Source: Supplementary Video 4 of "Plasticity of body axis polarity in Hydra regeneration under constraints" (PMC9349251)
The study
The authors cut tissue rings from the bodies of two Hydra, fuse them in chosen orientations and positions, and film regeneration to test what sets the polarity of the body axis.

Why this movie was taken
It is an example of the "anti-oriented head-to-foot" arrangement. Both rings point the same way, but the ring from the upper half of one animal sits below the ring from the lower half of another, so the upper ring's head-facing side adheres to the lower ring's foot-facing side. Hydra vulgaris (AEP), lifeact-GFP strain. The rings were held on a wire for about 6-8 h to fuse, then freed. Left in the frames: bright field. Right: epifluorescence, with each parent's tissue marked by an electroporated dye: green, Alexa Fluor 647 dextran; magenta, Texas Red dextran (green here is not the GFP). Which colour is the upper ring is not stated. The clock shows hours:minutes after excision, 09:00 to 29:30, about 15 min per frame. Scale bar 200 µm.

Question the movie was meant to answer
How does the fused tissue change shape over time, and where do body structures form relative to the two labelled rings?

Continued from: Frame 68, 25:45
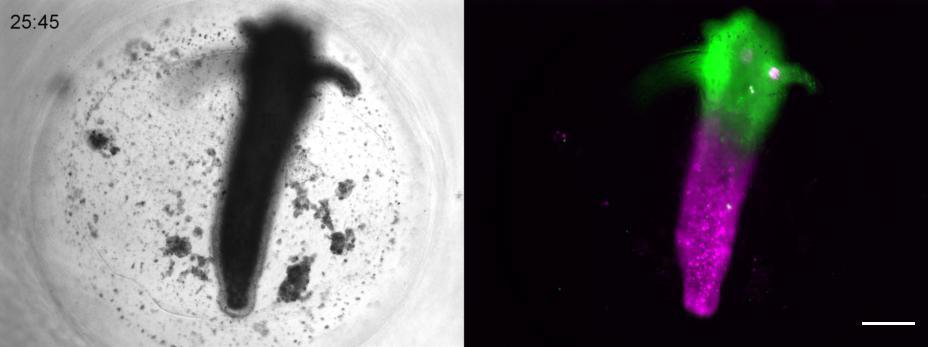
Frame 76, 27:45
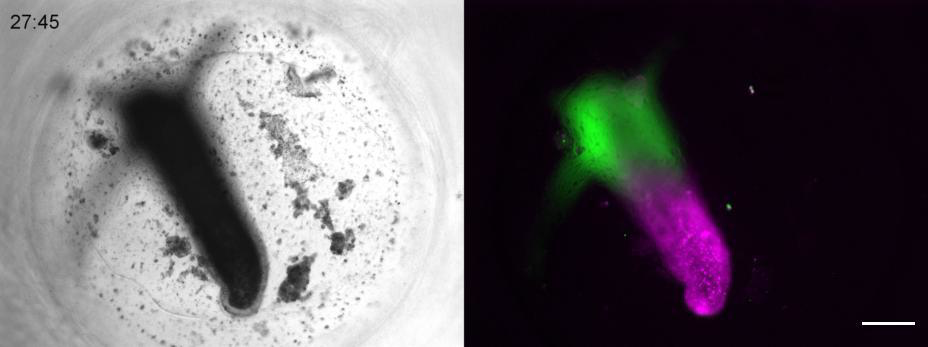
The young polyp is filling out its head: the bud on the Alexa Fluor 647 ring, seen as a bump since 22:30, is now a third tentacle. A short, round-tipped stub beside the mouth-cone dome, near the blurred tentacle, shows at 26:00, 26:15, 26:30, 26:45, 27:15 and 27:30, roughly 60-100 µm long. Recurring at the same place at both longer and shorter body lengths, it fits a tentacle bud better than a wall fold.

Meanwhile the body shortens from about 1.1 mm to 0.8 mm by 26:30 and re-extends. It then contracts while leaning sharply to one side at 27:00, returns by 27:15, and leans the other way at about 1 mm by 27:45. Unequal longitudinal ectodermal contraction probably steers it. The Texas Red tip shifts only some tens of micrometres, and at 27:45 its knob bends against the leaning column, as though gripped at the base, which adds to the evidence for a firm hold.

The double-dye patch moves with the head, as does a fainter one farther toward the mouth cone, while two nearby specks stay on the dish and are debris. The dye border holds, and no second head appears.

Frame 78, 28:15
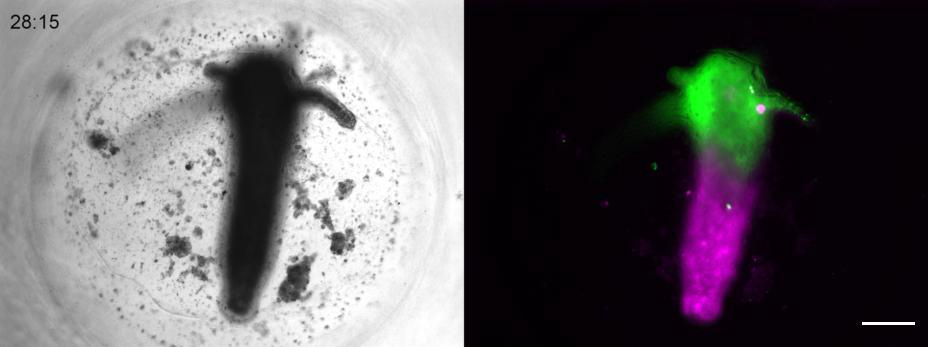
The young polyp leans farther to one side, then sweeps its head back over a foot that stays put, and this pose shows its third tentacle clearly. By 28:00 the axis tilts about 20° more, with the Texas Red column curved above its knobbed base. By 28:15 it has swung about 55° the other way, straightened and lengthened slightly to about 1 mm. Longitudinal ectodermal fibres probably shorten on alternate flanks. The head travels about 0.75 mm while the foot moves only about 20-30 µm, further supporting basal attachment.

The third tentacle is now a round-tipped stub about 90 µm long with a narrowed base, separate from the long, blurred neighbour. The opposite tentacle, shorter and sharply focused, carries Alexa Fluor 647 along its length, as expected of head-ring tissue. The double-dye patch is a compact bright spot near its base. It has kept that place for eight hours of contraction, so it is firmly attached to or inside the wall; engulfed debris or a few Texas Red cells would both fit. No second head appears, and the dye border persists.

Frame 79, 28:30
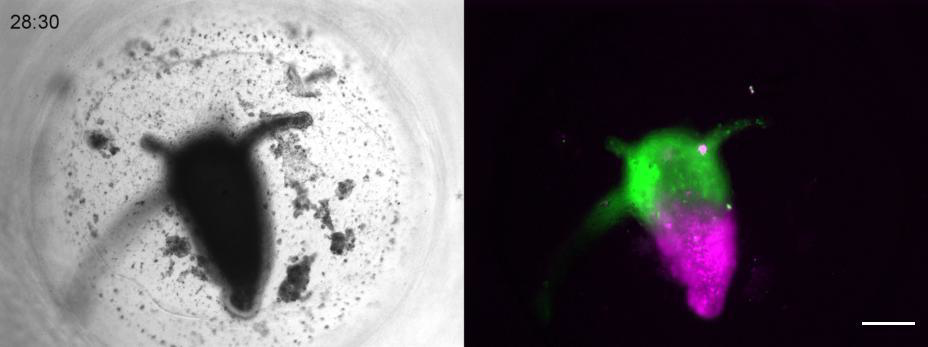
The young polyp shortens and fattens over a fixed foot, a whole-body contraction with only a slight lean. It goes from about 1 mm to 0.7 mm long and broadens by roughly half near the head, as a fluid-filled tube should when its longitudinal ectodermal fibres contract. The Texas Red ring loses about 30% of its length and the Alexa Fluor 647 ring about a fifth, so the muscle pull probably runs across the graft. The head withdraws nearly 0.4 mm while the Texas Red tip moves less than about 20 µm, again favouring basal attachment.

The tentacles do not contract with the trunk: the long, blurred one still reaches more than 0.5 mm, and the sharp one keeps its length but now points away from the foot. This restores some of the earlier case for separate muscle control. The third, dye-bearing tentacle remains distinct at about 100-130 µm; slight lengthening could be extension, growth or viewing angle. The double-dye spot again travels with the head, while two other specks stay on the dish. The dye border holds.

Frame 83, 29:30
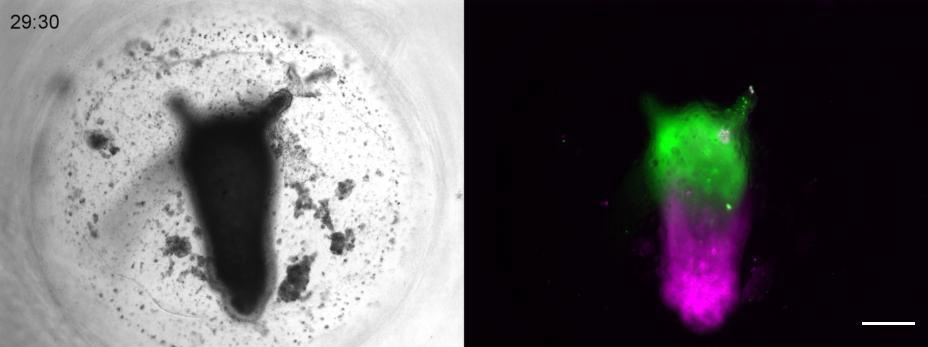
The young polyp runs two rounds of stretching and contraction over a fixed foot. It reaches about 1.1 mm by 28:45, then balls up to roughly 0.6 mm by 29:00, its Texas Red column halving in length and about doubling in width as longitudinal ectodermal fibres probably shorten it. At 29:15 it leans out again with its head far out of focus while the foot stays sharp, so it is probably rearing off the dish; by 29:30 it is upright and about 0.8 mm long. The foot bulges out in the contraction but returns to within some tens of micrometres, which favours basal attachment; its knob vanishes meanwhile, so that shape does not identify a basal disc.

The sharp tentacle shortens from about 250 to 140 µm, even as the trunk re-extends at the end, supporting separate muscle control, though tilt may contribute. The third tentacle persists.

The movie ends with one head at the free Alexa Fluor 647 end, the foot end in Texas Red tissue and none at the junction. Since the authors report a reversed axis, the head stands on the upper ring's originally foot-facing edge, and the foot end on the lower ring's originally head-facing edge. Both rings have therefore turned their inherited polarity around. Neither the greatest head potential, buried at the junction, nor inherited direction alone placed the head there.

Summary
Two fused Hydra rings rebuilt one polyp with a reversed axis. Each ring is a tube of two muscular epithelia, ectoderm and endoderm. At 09:00 they formed a compact, featureless ovoid with the two dyes at opposite ends. From 10:00 both rings repeatedly stretched and contracted together, probably through circular endodermal and longitudinal ectodermal fibres, so the junction bore load early. From about 17:00 the Alexa Fluor 647 end showed a recurring corner or knob. By 20:15 that ring carried two tentacles, which persisted. At 21:00 a clump carrying both dyes lay where the head's tip had been, probably gut debris expelled through a forming mouth. The Texas Red end became a slim, tapering column and from about 21:45 stayed in place, or returned to it, while the head retracted, reached to over 1 mm and swung across the dish. A third tentacle began as a bump at 22:30 and was a clear stub from 26:00. The main dye border stayed coherent to 29:30, so the parental tissues did not mix widely. No open mouth or identified basal disc cells were seen.

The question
The movie answers the descriptive question clearly. The graft goes from a compact ovoid (09:00) through irregular, pulsing shapes (18:30) to a polyp with tentacles (20:15) and a long column (23:30, 25:30). The only head forms at the free Alexa Fluor 647 end, the apparent foot at the free Texas Red end, and the junction becomes trunk (23:30, 29:30). The frames alone do not say which ring was upper, but the authors' legend states that the head formed on an originally foot-facing edge and that polarity reversed. In this arrangement that edge belongs to the upper ring, so Alexa Fluor 647 marks it. Inherited polarity, which favoured the lower ring's free end, was therefore overridden, yet the head did not form at the buried junction either. It formed at the free end of the ring from nearer the original head. Original position may thus bias which ring makes the head, with a free, closing end as the site; one animal cannot prove this. Reversal under grafting is known from other work (PMC8872179).

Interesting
First, a corner or knob recurs in Alexa Fluor 647 tissue from 17:00-18:15, two to three hours before clear tentacles, and dye landmarks link the two corners at 20:00 to the two tentacles at 20:15. Muscle probably hides and reveals buds that are already there. Confidence is moderate, because the body turns. In the authors' oriented graft, which kept its polarity (Video 3), small knobs appear by 16:30-17:00 and tentacles by 18:30, so reversal may cost only about two hours; each is one animal. In related work the future mouth is marked by an aster in the actin fibres about 8 hours after excision (PMC8872179), so lifeact-GFP imaging with a Wnt3 reporter would show when the new direction is set.

Second, behaviour shifts from turning and shifting across the dish to pivoting about the Texas Red end after about 21:45. Foot function may therefore appear soon after the tentacles. Confidence is fairly high: the foot outline moves up to about 110 µm in the deepest leans, but returns to within about 10 µm (24:15, 25:45). Peroxidase staining of basal disc cells at timed stages, with gentle flow to test adhesion, would check this.

Third, a dense mass inside the head (20:15-20:45) is followed by a clump with both dyes outside its tip as the body contracts (21:00). The mouth may open within an hour of the first clear tentacles. Confidence is moderate, since the passage falls between two frames; faster imaging with a dyed gut content would test it.

